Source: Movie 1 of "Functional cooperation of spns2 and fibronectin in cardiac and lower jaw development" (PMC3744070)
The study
The authors use zebrafish mutants and morpholino knockdowns to ask how sphingosine-1-phosphate signalling (the transporter Spns2 and S1P receptors) and the cell adhesion molecule fibronectin act in heart and lower jaw development, including the migration of cardiac progenitors from both sides of the embryo toward the midline.

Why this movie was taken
It is the wild-type reference for a companion movie of a fn;spns2 double mutant at the same age. One live embryo at 28 hours post-fertilization is filmed in a single panel. The red signal is most likely mRFP from the Tg(cmlc2:mRFP) line, which the paper uses to visualize the heart; the rest of the embryo appears as a dim, red-tinted background. The matching still images in the paper are ventral views; the movie's own view is not stated. The file has 43 frames; frame interval, playback speed and scale are not given. The movie number was inferred from file order and frame content.

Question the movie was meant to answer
Where is the labelled heart tissue in a wild-type embryo, what form does it have, and what, if anything, does it do over the clip?

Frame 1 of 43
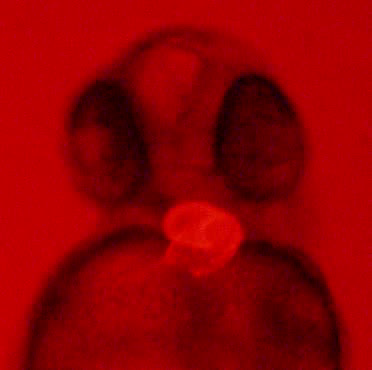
The wild-type embryo has already assembled its heart muscle into one structure: a single cmlc2-labelled mass lies close to the midline, just behind the eyes where the head meets the yolk. The cmlc2 promoter is active in differentiated cardiomyocytes, so the mRFP most likely marks myocardium and leaves the endocardium and blood unlabelled. The labelled tissue is compact and rounded, with brighter rims, an internal bright fold and a dimmer, broad extension over the yolk. This fits a hollow, bending tube whose walls overlap in projection, though chambers cannot be assigned securely. It sits slightly to one side, perhaps reflecting normal leftward jogging, but the unstated view leaves its handedness open.

From other work, cardiac progenitors arise on both sides of the embryo and migrate to the midline, where they fuse and form a tube. Spns2 exports sphingosine-1-phosphate, which acts through S1P receptors, and fibronectin supports the migrating sheets and their epithelial organisation (PMC3724881). Losing this signalling can leave two separate hearts, or cardia bifida. Here no second labelled domain is visible, so fusion was completed before filming.

By 28 hours a zebrafish heart normally beats, with contraction travelling from the venous to the arterial end. One frame cannot show that; the following frames can test it.

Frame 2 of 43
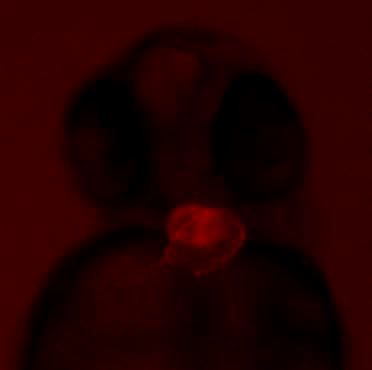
The heart muscle remains a single mass between head and yolk, and its walls now show more clearly that it is hollow. A thin, grainy rim curves around the side next to the yolk and encloses a darker space, while a bright band crosses the middle where myocardial walls probably overlap or fold. The grain may reflect individual cardiomyocytes in a layer about one cell thick, as is known for hearts of this age, but single cells are not resolved. The embryo, its surroundings and the heart dimmed together, so this is a change in display or exposure and not a loss of mRFP.

The heart also changes shape while the head and yolk stay in place. The head-side lobe, open around a dark interior in frame 1, partly fills with mRFP signal and draws in its free edge. The dimming works against such filling, so cardiomyocytes in the lobe are probably starting to shorten, although tilting of the tube or compression could contribute. A repeating cycle of narrowing and refilling would be needed to establish contraction.

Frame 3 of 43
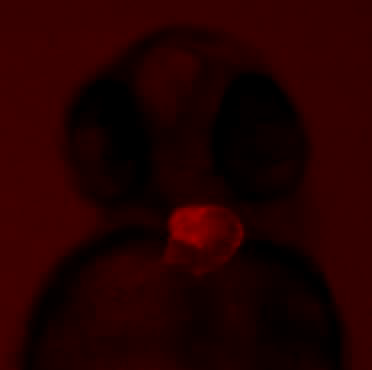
The heart wall is now moving on its own, probably partway through a contraction. The eyes, head and yolk edge hold still and the background brightness barely changes, so neither drift nor exposure explains it, which strengthens the tentative reading from the previous frame. The brightest myocardium shifts from the central band into the lobe opposite the curved rim, where the darker interior fills in. The whole outline also draws in slightly on both sides, while the extension over the yolk stays in roughly the same place, perhaps because that end of the tube is tethered.

Local brightening fits cardiomyocytes shortening and pulling the walls together, which stacks more mRFP-bearing tissue along the line of sight; tilting or twisting of the tube could do the same. New mRFP synthesis would not explain signal moving between regions. No refilling has been seen yet, so rhythm and the direction of any contraction wave remain open.

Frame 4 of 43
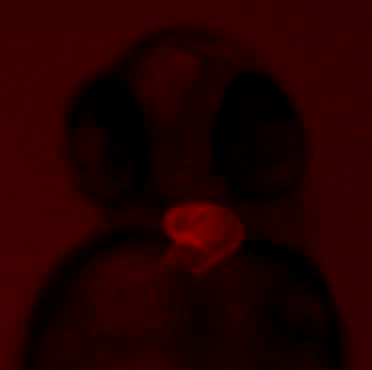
The heart muscle now relaxes in one region while it tightens in another, which makes a beat the likeliest explanation. The lobe that was densely bright a frame ago bulges outward again and shows a darker interior inside a bright rim, the refilling that was missing before. On the opposite side, the rounded wall next to the yolk flattens into a straight, oblique band and the space inside it brightens, as expected if cardiomyocytes there are shortening and drawing the walls together. The eyes and yolk edge stay still, so whole-embryo movement does not explain this.

Opposite changes in the two regions suggest that contraction passes along the tube, and that the narrowing part may push fluid into the relaxing one, although mRFP does not show the fluid. A rocking or twisting tube could contribute. The end over the yolk stays anchored and is probably the venous inflow, but the wave's direction and rhythm need further cycles.

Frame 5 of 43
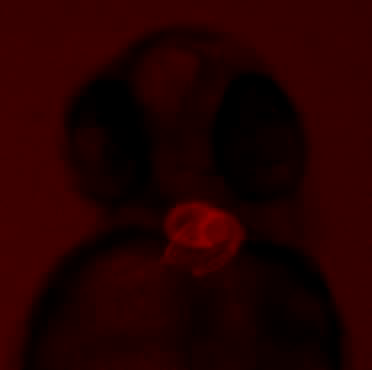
The yolk-side part of the heart tube relaxes and refills, so this wall has now gone from curved to flattened and back to curved, the best evidence so far for a beat. The oblique band of the previous frame springs back into a rounded, grainy rim, and the myocardium beside it thins out as its walls separate. The opposite lobe stays open with a wider dark interior, so most of the heart is probably near diastole.

With the walls apart, the end over the yolk appears as two diverging edges, so it is probably a broad, funnel-like inflow, its tips still tethered. In other work the heart at this age is conical, with the broader opening at the venous end (PMC8354640). A bright curved fold now separates the two regions. It could be the bend where the future atrium and ventricle meet, or simply overlapping walls. One cycle does not establish rhythm, and if frames are sparse relative to the beat, their order may misstate the wave's direction.

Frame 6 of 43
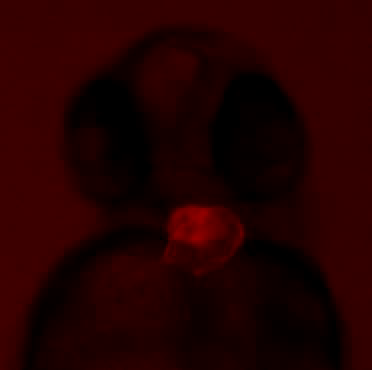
The head-side lobe of the heart appears to be contracting again, the first sign that the beat repeats. Its dark interior fills with a dense, patchy mRFP signal and its free edge draws inward. This lies between its states in frames 2 and 3, as expected if cardiomyocytes shorten and bring the front and back walls together. The yolk-side wall stays rounded and thin around a dim space, so that region is probably still relaxed and filling. The inflow tips hold their position, again suggesting that they are anchored.

The curved fold that divided the two regions in frame 5 keeps its place but loses its sharp outline as the lobe beside it becomes dense. It could therefore be a bend of the tube or a wall overlap that stands out only when the walls are apart. The two regions now look out of phase a second time, as sequential contraction along a tube would produce. Being slightly past the frame 2 state after four frames suggests an apparent cycle a little under four frames, but sparse sampling could hide extra beats, leaving the wave's direction unresolved.

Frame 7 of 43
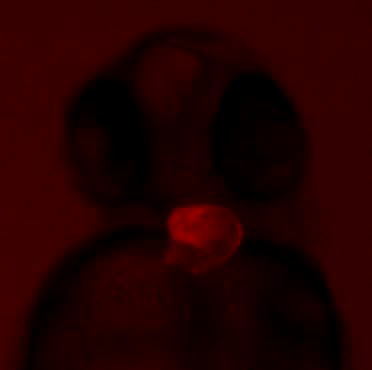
The heart is between phases, with the head-side lobe still largely contracted and the yolk-side wall perhaps just starting to tighten. The lobe keeps a dense mRFP signal, but the brightest myocardium now lies along its outer edge and in an oblique band where it meets the inflow, so its walls are probably shifting or beginning to separate. Next to the yolk, the rounded wall draws in very slightly and the space inside it brightens, as early cardiomyocyte shortening would produce, although it keeps its curve.

This state resembles frame 3, four frames earlier, but is slightly further on, as expected if an apparent beat takes a little under four frames and each one is sampled at a slightly different phase. The inflow tips stay put while their edges blur into a diffuse patch, perhaps from narrowing there, but compression could do the same. The wave's direction remains unresolved.

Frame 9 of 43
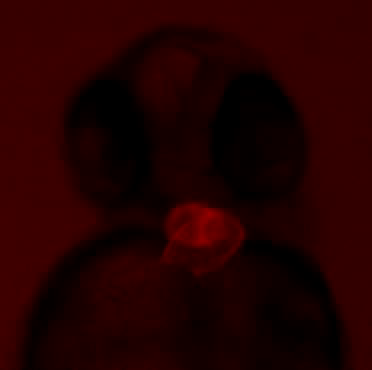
The heart repeats the beat sequence seen earlier, which makes rhythmic contraction much more secure. First the yolk-side wall tightens while the head-side lobe relaxes: the wall straightens into an oblique band and the space beside it brightens, as the lobe reopens around a dark interior. Then the yolk-side myocardium relaxes, so its thin curved rim and the diverging inflow edges return, along with the bright fold beside the open lobe. The head and yolk stay still throughout.

These states match frames 4 and 5, and the dense lobe of frame 7 resembles frame 3, so similar phases recur about every four frames.

The yolk-side wall runs into the inflow and is probably the future atrium, with the lobe the future ventricle. Their alternation fits atrial emptying into a relaxing ventricle, but no blood is labelled, and sparse sampling could still hide beats or reverse the apparent wave.

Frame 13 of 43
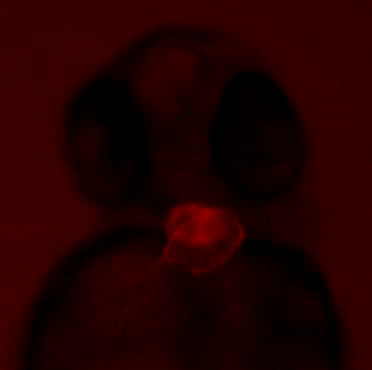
The wild-type heart keeps a steady beat while its structure and place stay the same. The head-side lobe fills with dense mRFP signal as it contracts, then reopens around a dark interior while the yolk-side wall tightens against an oblique band. By frame 13 that wall has relaxed again into its thin, grainy curve. This is the third pass through a similar sequence, again about four frames long. The lobe is slightly more filled than in frame 9, so the match is close but not exact.

Such regularity probably reflects pacemaker activity. In other zebrafish work, excitation at 24 hours already travels one way from the venous inflow to the outflow (PMC2430899). The beat rate cannot be calibrated here. One study reports about 54 beats per minute at 30 hours (PMC3751826), which at four frames per beat would need only about three and a half frames per second; a faster heart would need faster filming. Neither speed is verified, so hidden beats remain possible.

The myocardium remains one fused organ with no lasting mRFP change, and its inflow edges stay anchored. The dense lobe and sparser yolk-side wall persist through the cycle, which modestly supports the ventricle and atrium assignments.

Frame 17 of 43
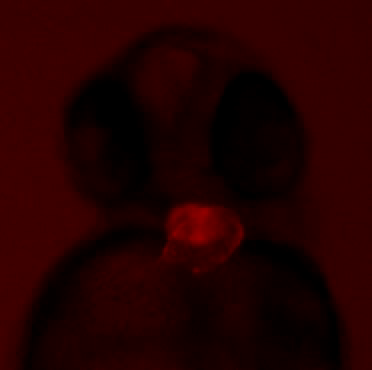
The wild-type heart completes another beat in the same order, and its form is otherwise unchanged. The head-side lobe contracts into a dense mass while the yolk-side wall stays rounded. That wall then tightens into an oblique slope as the lobe reopens, and it relaxes again before the lobe begins refilling with dense mRFP signal. If the frames do not alias the beat, this is atrial contraction followed by ventricular contraction, the order expected for conduction from the venous inflow.

The lobe is further into its contraction than in frame 13, which was itself slightly ahead of frame 9. This steady creep fits an apparent cycle of three and a half to four frames. It probably reflects sampling of a steady beat, not a gradual loss of ventricular filling, since the lobe still opens fully within this cycle. The myocardium remains one organ, with its inflow edges anchored over the yolk.

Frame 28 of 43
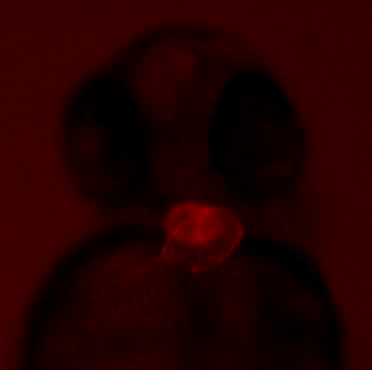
The wild-type heart keeps beating with no visible change in rhythm, order or form. The head-side lobe contracts over about two frames, packing its myocardium into a dense mass. It then reopens around a dark interior just as the yolk-side wall draws into a tight oblique band, and that wall soon relaxes into its thin, grainy curve. This alternation again fits a probable atrium emptying into a relaxing ventricle. Ventricular shortening seems to last longer than atrial shortening, though sampling is coarse.

The heart now closely matches its frame 17 state. If three apparent beats fit into these eleven frames, each lasts about 3.7 frames, within my earlier range, but aliasing could still hide faster beats. The steady return supports sampling as the cause of the creeping phase and argues against failing contraction. Through repeated strain the myocardium stays one organ, anchored at its inflow, with no clear loss of mRFP or progress in looping.

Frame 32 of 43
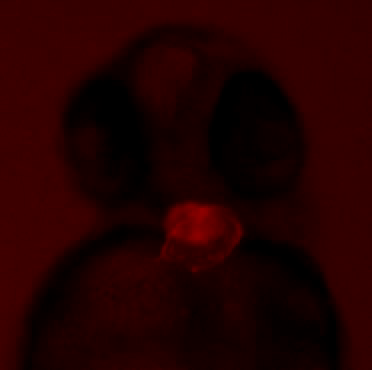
The heart goes through one more apparent beat and returns almost exactly to its frame 28 state, so neither its form nor its function has visibly changed. The probable ventricle contracts into a dense mass with its free edge drawn in. It begins to widen as the yolk-side wall, probably atrial, straightens into an oblique band, then opens fully as that wall relaxes to its rounded curve. The ventricle is slightly more filled with mRFP signal than in frame 28, as expected if the apparent cycle is a little shorter than four frames.

The curved bright fold returns beside the open ventricle, at the same phase and nearly the same place as in frames 5 and 9. That suggests a stable bend, perhaps the future atrioventricular junction, that stands out only when the walls separate. Without an endocardial or valve marker, this remains a guess.

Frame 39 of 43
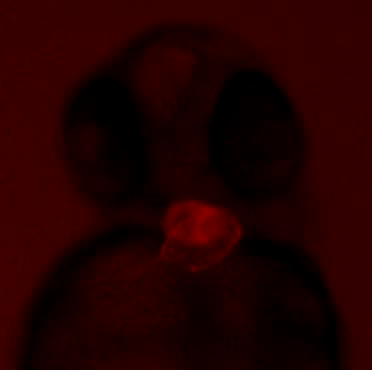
The heart keeps beating as one fused organ, and this stretch adds evidence that each contraction starts at the inflow. While the probable ventricle is still dense and contracted, the sharp inflow edges over the yolk merge into a diffuse patch. Only then does the yolk-side atrial wall pull into an oblique band as the ventricle reopens, and the inflow edges return sharply when the atrium relaxes. The same blurring came at this phase in frame 7, where I could not exclude compression; its recurrence favours real narrowing by inflow cardiomyocytes. An inflow-atrium-ventricle order fits a pacemaker at the venous end, unless aliasing reverses the apparent sequence.

The ventricle is now less filled with mRFP signal than in frame 32. Two apparent beats of about 3.7 frames would take slightly longer than these seven frames, so the heart is simply caught earlier in its cycle. Its anchoring, bend and overall form show no lasting change.

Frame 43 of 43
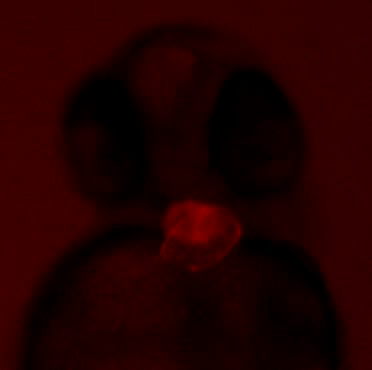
The wild-type heart finishes the clip with one more beat, and the beat again appears to start at the inflow. The probable ventricle packs into a dense mass while the inflow edges are still distinct. Those edges then merge into a diffuse patch, and the nearby atrial wall draws in while its far end stays rounded. One frame later, mRFP signal fills the atrial region beside the bend as the ventricle reopens around a dark interior. This progression along the atrium fits a travelling contraction, although aliasing could still reverse it.

By frame 43 the atrium has relaxed and the ventricle is slightly more filled with signal than in frame 39, as expected if each apparent beat lasts about 3.7 frames.

As a wild-type reference, the movie shows one hollow, bent and rhythmically beating myocardial structure near the midline. Its formation, which in other work depends on fibronectin and sphingosine-1-phosphate signalling, preceded filming, so neither pathway is tested here.

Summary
The wild-type heart works as a muscular pump: cardiomyocytes form a hollow, bent tube, and regions of its wall shorten in turn. By frame 1 it is already one cmlc2-labelled organ near the midline, between head and yolk. The probable atrium, a thin yolk-side wall, tightens into an oblique band (frame 4) while the head-side lobe, the probable ventricle, opens. The atrium then relaxes (frame 5), and the ventricle packs into a dense mass (frames 6–7).

This sequence repeats to frame 43 with a steady apparent period of about 3.74 frames; atrial tightening recurs eleven times, from frame 4 to frame 42. Within each apparent beat the inflow brightens first, the atrial wall tightens about a quarter-cycle later, and the ventricle is densest about 0.6 of a cycle after that. This order fits a venous pacemaker, as in calcium imaging at 24 hours (PMC2430899), although aliasing could hide beats or reverse the order. No frame interval is given, so heart rate is unknown. The early dimming affects the whole field and is not mRFP loss.

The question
The movie answers clearly where the labelled tissue is and that it moves rhythmically, and partly what form it has. The myocardium is a single structure near the midline, slightly to one side, between the eyes and yolk (frames 1 and 9). It is hollow and bent, with a funnel-like inflow over the yolk (frames 5, 9, 28). Its two regions contract alternately (frames 3–6, repeated to 43). In the companion fn;spns2 double mutant movie, two widely separated labelled domains each move rhythmically, so the single midline organ is the main contrast. Chamber identities, true heart rate, wave direction and left-right handedness remain uncertain, because there is no chamber marker, time scale or stated view. Cardiac progenitor migration and fusion finished before filming, so this movie alone does not test S1P or fibronectin function.

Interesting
1. The inflow edges blur just before the atrial wall tightens, most clearly in frames 7, 11, 22, 37 and 41. Inflow cardiomyocytes may start each beat and narrow the entrance, limiting backflow. Confidence is moderate for the recurring order and low for its effect on flow; fast calcium imaging with labelled blood cells would test both ideas.

2. A bright fold returns at nearly the same place whenever the probable ventricle opens (frames 5, 9, 31). It may be the future atrioventricular bend, or only overlapping walls. In other work conduction shows no delay at 24 hours and slows at the atrioventricular canal by 36–48 hours (PMC2430899), so this heart may precede that delay. Confidence is low; chamber-specific myosin markers, an endocardial reporter and fast light-sheet imaging would distinguish these.

3. The inflow edge over the yolk looks shorter and rounder at frame 43 than at frame 9, in a similar beat phase. Over the clip the lower inflow tip drifts by about 8% of the heart's width, and the eyes drift the same way by about two thirds as much, so embryo drift and tilt explain most of it. Confidence in real inflow remodelling is very low; longer, beat-synchronised imaging with fixed reference points would settle it.

